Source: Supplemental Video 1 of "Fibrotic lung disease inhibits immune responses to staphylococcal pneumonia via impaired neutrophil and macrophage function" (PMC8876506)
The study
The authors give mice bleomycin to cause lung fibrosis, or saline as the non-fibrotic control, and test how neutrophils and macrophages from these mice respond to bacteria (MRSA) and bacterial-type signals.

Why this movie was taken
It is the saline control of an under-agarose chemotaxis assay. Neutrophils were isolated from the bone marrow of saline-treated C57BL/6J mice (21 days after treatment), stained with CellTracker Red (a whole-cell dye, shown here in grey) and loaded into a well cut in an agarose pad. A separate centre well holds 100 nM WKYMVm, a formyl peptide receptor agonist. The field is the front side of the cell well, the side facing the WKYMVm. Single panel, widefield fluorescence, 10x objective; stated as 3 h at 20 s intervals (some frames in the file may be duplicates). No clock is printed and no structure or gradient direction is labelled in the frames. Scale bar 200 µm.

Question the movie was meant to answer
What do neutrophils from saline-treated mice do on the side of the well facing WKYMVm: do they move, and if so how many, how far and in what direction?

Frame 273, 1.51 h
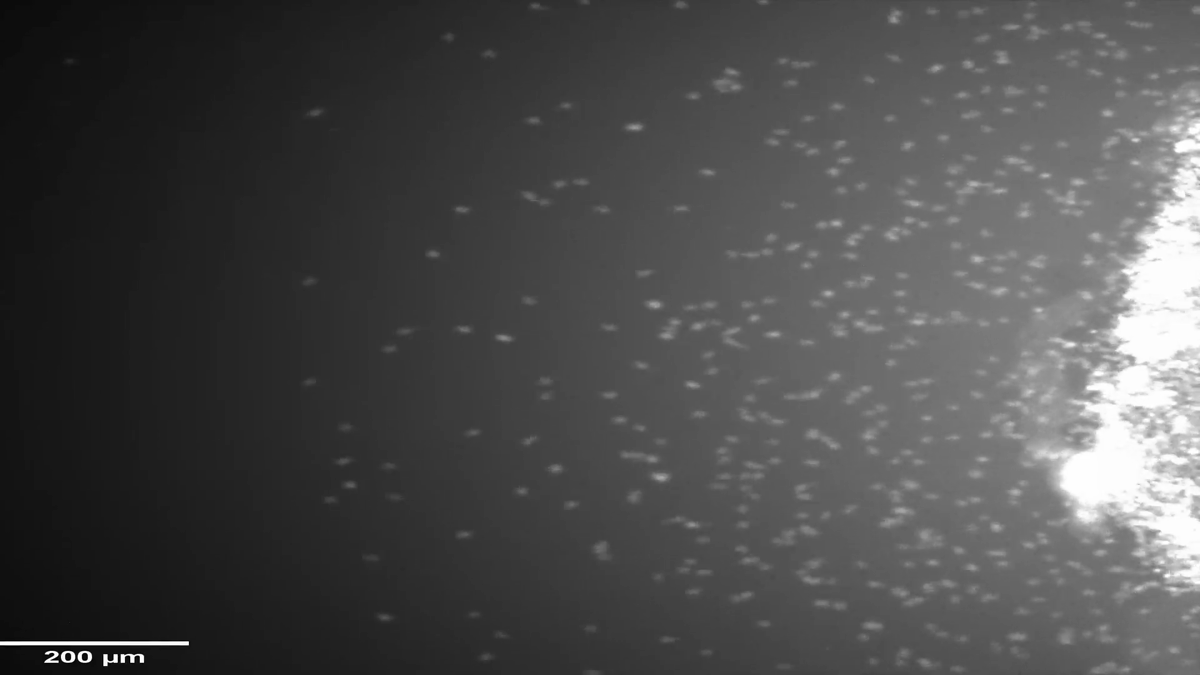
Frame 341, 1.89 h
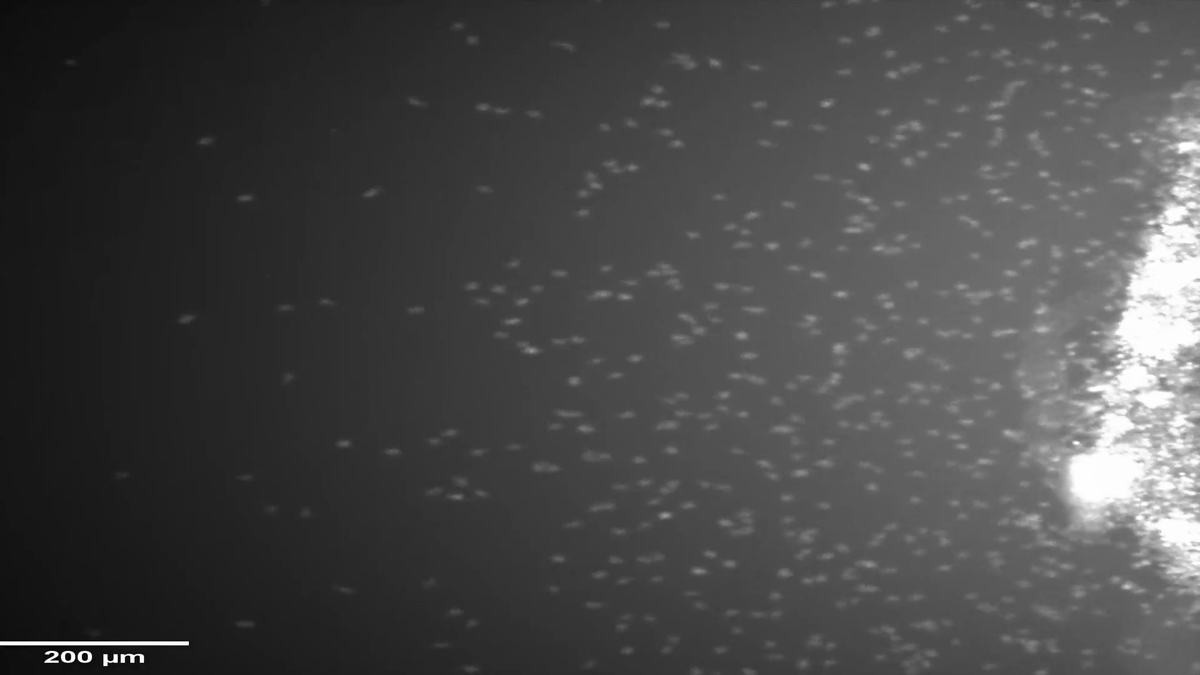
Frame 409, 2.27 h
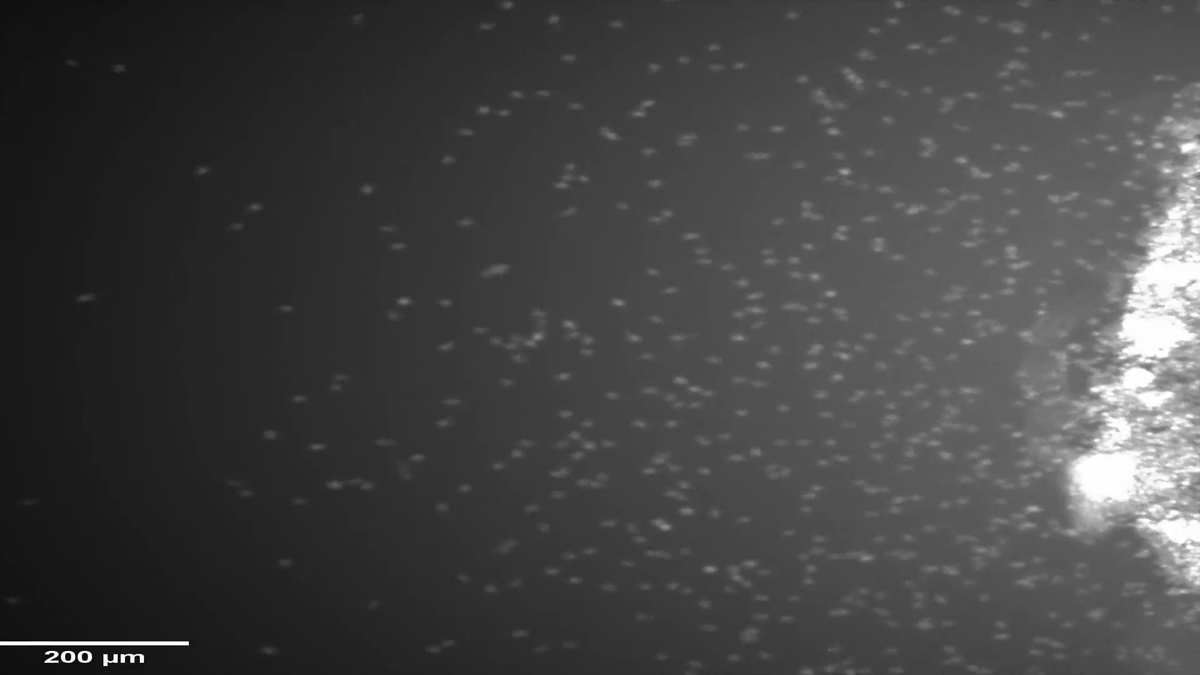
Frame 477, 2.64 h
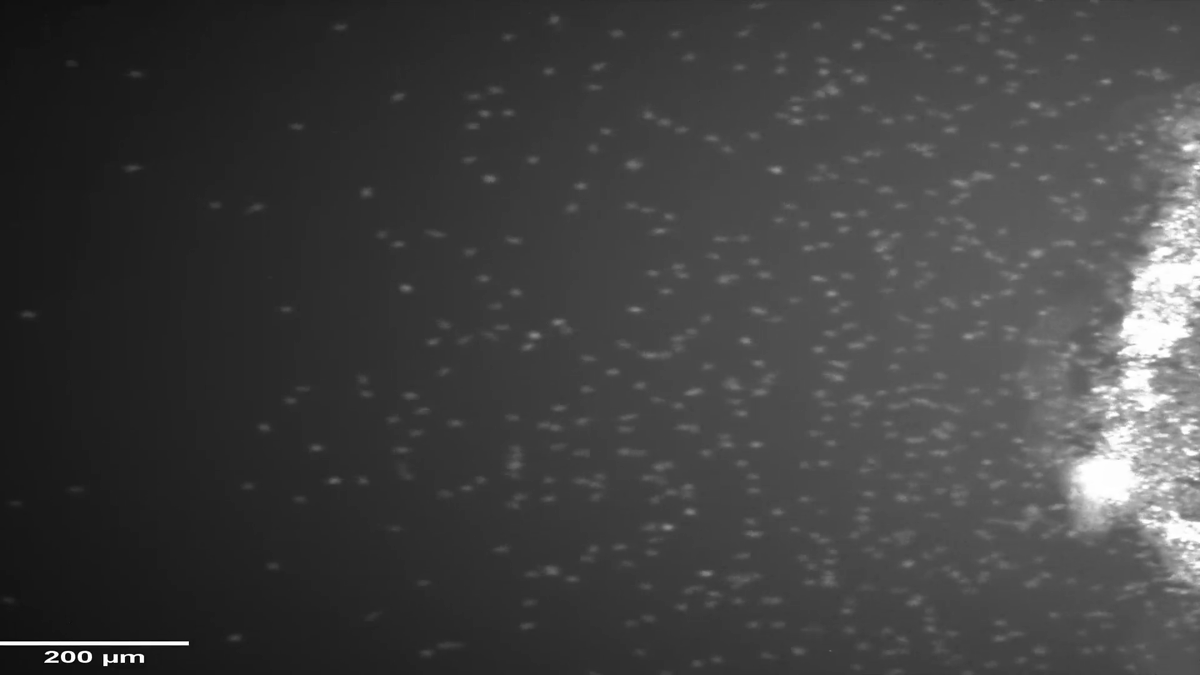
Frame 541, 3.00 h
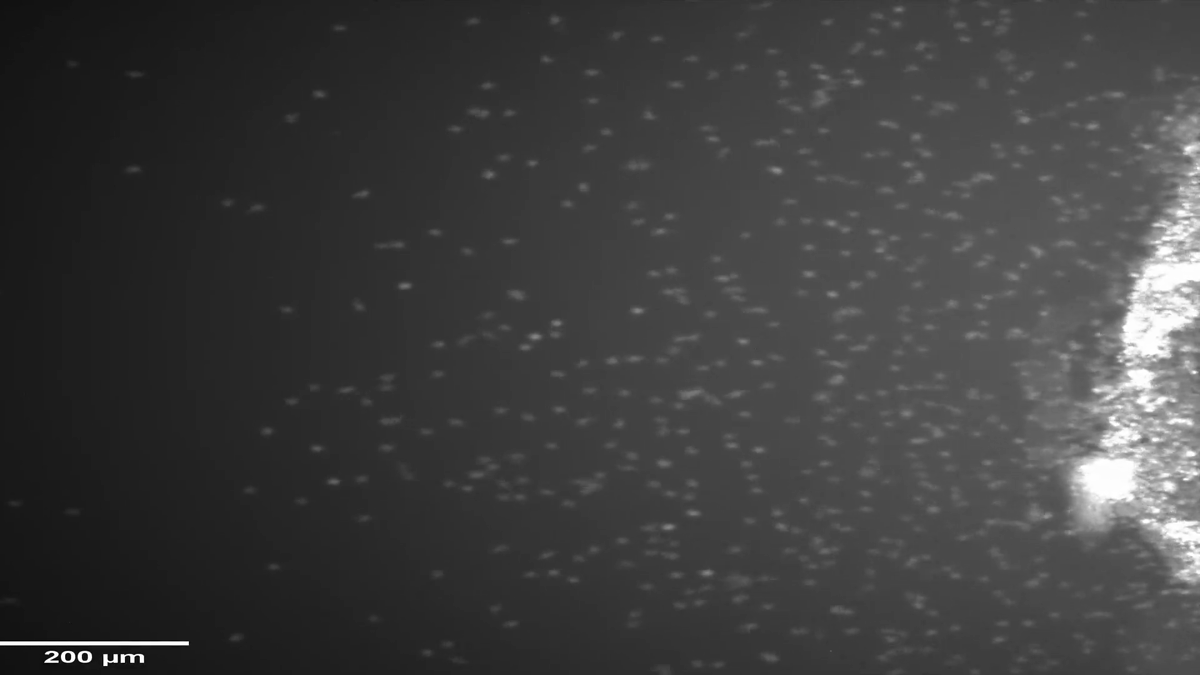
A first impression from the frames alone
Arrest starts beside the well and reaches the farthest cells last. Seen: at 1.89 h about a quarter of cells near the mass are at rest. At 2.27 h it is nearly 40% near versus about 12% far, and at 2.64 h about half versus a third. Established: formyl receptor desensitisation rises with agonist dose and exposure time. Inference: the far cells left earliest and should have met the most peptide, yet they stop last, so simple cumulative desensitisation predicts the opposite order. Better fits would be a stop signal or shortage spreading from the crowded well (low oxygen, acid, proteases, released mediators, peptide breakdown), a gradient flattening there first, or late leavers being intrinsically weak crawlers.

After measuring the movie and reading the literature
Crawling cells slow together; near ones rest first
Neutrophils that crawled out towards a bacterial-type signal come to rest first near their starting well, but the cells that could be followed lost speed by a similar proportion at every distance beyond 150 µm, so the order there mostly reflects slower cells being nearer; whether something extra stops cells right beside the well is left open.

What could not be tested comes first: nothing here identifies a cause, time since exit could be followed in too few cells (38), and near movers are lost from tracking more often than far ones (7 of 27 followed for 20 min within 150 um, 24 of 26 farthest out).

The observation stands. Without tracking, 47% of about 80 cells per frame within 150 um of the mass stayed put for five minutes at 1.83 h, against 4% of about 152 at 500-800 um. By 2.83 h all bands were near 60-66%. It holds at other thresholds. The movie is squashed vertically, which I corrected.

The idea of an arrest spreading out from the well is weaker. Near movers were already slower at 1.0-1.5 h, 24 against 51 um per five minutes. From 1.83 h, the 210 movers that could be followed beyond 150 um fell to 30-36% of their displacement in 20 minutes in every band, with no detectable trend with distance (slope -.036 per 100 um, CI -.080 to .015). Stopping in that region rises with clock time, and distance adds nothing detectable once prior speed is included. Slower cells reach rest sooner. This fits the first reader's last option, weak crawlers nearer the well, plus a slowdown shared across the field. Whether near cells were slow by nature or had been slowed there is not settled: the within-cell distance slope is .02 per 100 um with a wide interval in the main movie, and clearly positive in the bleomycin movie.

Several measurements go the other way. Between 1.33 and 1.83 h the distance slope leans towards stronger slowing near the well (.069, CI -.003 to .145, 99 cells). Within 150 um displacement fell to 19% (7 cells), 4 of 10 movers stopped, and the resting excess remains outside the area first covered by the mass. In the bleomycin movie, 10 of 48 near movers stopped, against 6 of 82 farther out. A local effect beside the well therefore remains possible.

The bleomycin movie slows at a similar rate about 0.7 h later. Light, desensitisation, a fading gradient and exhaustion cannot be separated.

The paper gives endpoint counts, distances and mean speed, not stopping. The nearest paper, PMC5460230, already reports standstill of some neutrophils under agarose. The spatial order was not found in print, in a limited search, and is largely what slower cells lying nearer would give. Endpoint distances at 3 h are read after most cells in this movie have stopped.

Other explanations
Extra stop signal or shortage within 150 um of the well, on top of the shared slowdown: about 20%. For: displacement ratio .19 (CI .09-.39, only 7 cells) v .30-.36 farther out; stops 4 of 10 and 4 of 6 movers; near excess persists outside the frame-1 saturated area; higher stop chance, fewer restarts; near excess in Video 2 (stops 10 of 48 within 150 um v 6 of 82 beyond at 1.83-2.33 h). Against: very few movers there in Video 1, and in Video 2 the displacement ratio is only .46 v .50-.54. Weak or damaged cells left by the mass would look the same: 2 of 34 tracked near resting cells ever moved 20 um in 5 min, in short tracks.
Arrest spreading outwards across the whole field, or gradient flattening near the well first: about 10%. Against: no distance trend in slowdown beyond 150 um after 1.83 h. For: the early lean at 1.33-1.83 h. Gradient not imaged.
Cumulative desensitisation: neither shown nor refuted. The order does not count against it, since threshold crossing also depends on starting speed.
Light damage: cannot be excluded as cause of the shared slowdown. Video 2 slows at a similar rate (-1.65 v -1.42 log/h within cells) about 0.7 h later on the recording clock, with cells emerging about 0.5 h later; illumination of the two is not stated to match.
Tracking artefact: rejected for the observation (tracker-free), not for the follow-up tests.

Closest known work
Nearest: PMC5460230 (opened, passages). Human neutrophils under agarose with soluble or bound formyl peptide; cells first run away from the well, then some stand still within 2 h (10% soluble, 31% bound); warns of phototoxicity and of crowding in the well affecting direction. Left as new: the near-to-far order of rest in mouse cells with WKYMVm, the near-complete late stop, and the similar proportional slowdown across distance.
PMC9038224 (opened, passages): review; GRK2 desensitisation stops swarming mouse neutrophils, minor effect on formyl receptors; TRPM2/FPR1 internalisation arrests neutrophils in gradients. Differs: no field-wide decline away from a source well.
PMC8718804 (opened, passages): strong blue light slows PC3 cells; other cell and light, supports light only as a rival.
PMC4917115 (opened, passages): HL60/Dictyostelium maze race; speed differences, no arrest order.

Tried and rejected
First detection run kept faint static spots; replaced by a stricter contrast rule. First Video 2 mask let well-interior cells into the near band; redrawn. Clock-only spatial simulation: poor fit of positions, not relied on. One common decay ratio applied to each band kept the order but overpredicted resting cells in every band, e.g. .58 v .46 and .32 v .17 at 2.17 h. The idea that near resting cells are just residue of the mass: weakened, since most moving near cells lie in the same area and the excess remains outside it. Onset of sustained rest in proven movers, median 2.35/2.49/2.37/2.46/2.61 h near to far (10/24/36/46/13 cells): little order, but limited to cells tracked to rest. Exit-age regression: too few cells. Videos 5-6: rough detection under drawn circles; in Video 5 the far cells, not the near ones, rest early. A check prints "30 min" where the lag is 20 min.

